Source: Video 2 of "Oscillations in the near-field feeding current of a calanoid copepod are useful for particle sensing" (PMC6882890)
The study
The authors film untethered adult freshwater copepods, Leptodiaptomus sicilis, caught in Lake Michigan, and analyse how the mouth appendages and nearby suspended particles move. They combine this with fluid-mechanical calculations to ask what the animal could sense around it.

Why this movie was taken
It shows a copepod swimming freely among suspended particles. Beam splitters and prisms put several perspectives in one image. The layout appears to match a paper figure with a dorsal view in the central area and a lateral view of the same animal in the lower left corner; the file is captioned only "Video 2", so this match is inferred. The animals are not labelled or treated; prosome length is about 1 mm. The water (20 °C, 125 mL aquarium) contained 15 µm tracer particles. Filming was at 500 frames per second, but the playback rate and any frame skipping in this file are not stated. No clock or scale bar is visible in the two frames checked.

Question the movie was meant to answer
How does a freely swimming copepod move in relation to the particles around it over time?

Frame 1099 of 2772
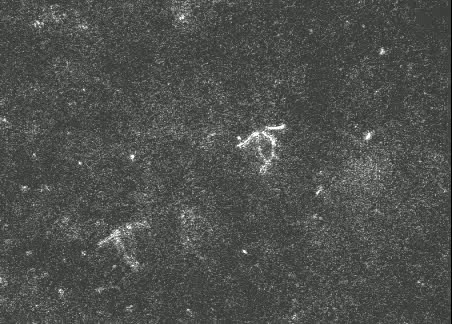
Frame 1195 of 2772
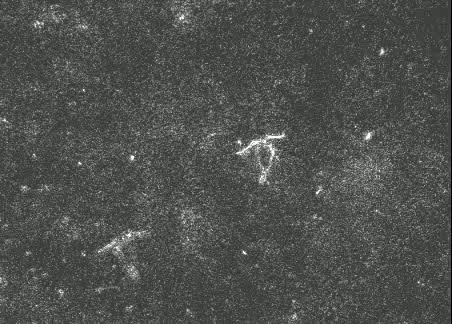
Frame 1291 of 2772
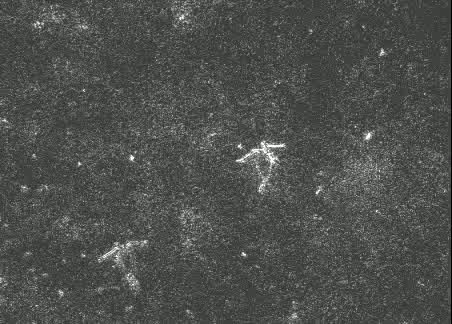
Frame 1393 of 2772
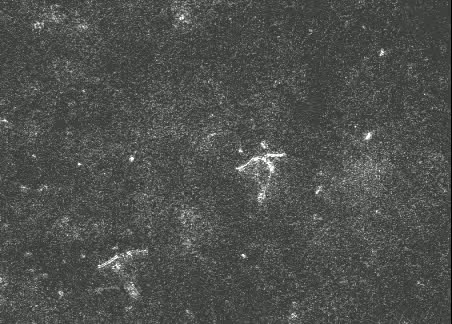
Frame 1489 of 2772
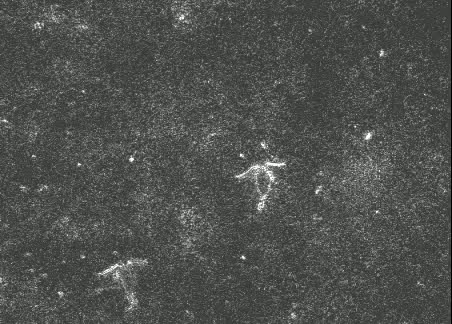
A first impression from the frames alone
Sinking pulls the missed particle toward the midline before the feeding current takes it. Seen: while the animal sinks, the particle follows about half as far and also drifts sideways toward the body axis. It starts beside the antennule tip (1028-1107) and is clearly inside it, nearer the head, by 1831. By eye its sideways offset from the head falls by roughly half. Renewed beating then brings it to the head. Established: fluid behind a body sinking in viscous flow follows it and converges on its axis. Inference: stopping and sinking turns an off-axis particle into one lying almost straight ahead, so a passive sink could widen the region from which food can be captured.

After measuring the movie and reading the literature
Particle drifts inward while the copepod sinks
In one filmed event, a particle the copepod had passed came about one third closer to its midline in one view while the animal sank, but it was already drifting inward just as fast while the animal swam up and its offset in depth did not shrink, so the sink itself is not shown to centre it.

First, what went against the claim. The idea that sinking pulls the particle inward needs the drift to be greater in the sink than before it. It is not: the particle drifts inward at 0.90 px per 100 frames during the animal's beating approach and 0.78 during the sink. It also drifts at 0.27 while the animal is far away. Its offset in depth does not shrink, moving 1.0 ± 0.4 px outward over 320 frames. A calibrated 3D track and a computed flow for cruising could not be obtained. All this is one particle in one sink of one animal.

What is seen. The copepod swims obliquely up past a particle, stops, sinks 66.6 px, then beats and takes it. The particle follows 32.7 px and moves 5.95 px inward in the central view, and the animal drifts 2.26 px toward it. The offset falls 35% (29% by antennule tips), not half. Both views are oblique, and the particle was about 17 px in depth from the antennule tip it seemed to touch. Combining views, off-axis distance falls about 12% over the frames where both can be measured.

What is untested. Slow viscous flow behind a sinking body should draw water inward, and a simple point-force model predicts 5.2-7.7 px. That agreement is suggestive only, since ambient drift may account for part of the motion; after removing it about 2-4 px may remain. The cause is therefore likely but not isolated. Of 48 other specks, 39 hardly moved sideways, which argues against a field-wide drift but not a local one.

What matters for feeding. The large change is retreat: the particle goes from 7 px behind the head plane to 27 px ahead, and its angle from forward from 109° to 31°. Retreat alone would give about 41°. Extending the cruise in a straight line leaves the particle far behind the head, so the stop probably did matter, but through retreat. In the final approach, about half of the alignment is the animal shifting sideways.

Print. Fig 2a of the source shows this event, and the text says receding makes passed particles available; Figs 1 and 4, S1 and S2 do not show it. Jiang (PMC10336373, opened) describes the same swim, sink and capture sequence in Centropages and credits the sinking current with turning diatom chains. Only a measured track of a compact particle is left as new.

Neither other movie offers a test. Verdict: a modest, one-event detail of a known manoeuvre; the claimed centring by sinking is not established.

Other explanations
1. Ambient or earlier feeding-current drift continuing through the sink: 25% as the main cause of the inward motion. For: equal drift rate before the sink, drift while the animal is far, and the up-left speck. Against: 39 of 48 other specks barely move sideways; the up-left track is faint and may be noisy.
2. Animal drift or turning toward the particle: real, about 27% of the sink-phase offset loss and about half of the final alignment. It cannot explain the particle's own 5.95 px. As sole cause 3%.
3. Oblique projection: inflates the central-view figure; depth does not converge. As sole cause 5%.
4. Sticking to the antennule: the two are separated in depth and the particle leaves smoothly. 2%.
5. Capture without the sink: a straight extrapolation leaves the particle 22-38 px behind the head, so probably not by straight cruising; it ignores turning and true flow, so it is only a rough test.

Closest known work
PMC10336373 (Jiang 2023, Centropages; opened in several passages) is nearest. Same: swim up, stop by food, sink with a measured sinking current dragging and shearing water from above, swim up and capture; sinking is proposed to manoeuvre food. Differs: the food is diatom chains that are rotated upright; centring of a compact particle is not described in the passages read.
PMC6882890 (source; opened): same event, receding then capture, no convergence.
Search only, not opened: PMC10548087 and PMC10762428 (comment and reply), PMC3483301 (nauplius prey capture), PMC11567967 (Euchaeta flow).
Left as new: only one measured track of a compact particle through a sink in Leptodiaptomus.

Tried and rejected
The first particle track ran onto the antennule and was replaced; frames about 961-1071 are unusable. The lateral fit at 1701 jumped to another speck and was dropped; the search was repeated with all peaks listed, and another speck hides the particle in that view from about 1796 to 1890. Automatic tracking of the animal in the other movies failed and was replaced by viewing 32 frames of each. Head position was set by eye (3 px uncertainty). My first draft credited the drift to the sink; the phase-by-phase speeds made me weaken that. The outward-moving speck below the animal is weak support: it drifts -0.36 px per 100 frames before the sink and -0.46 during it.

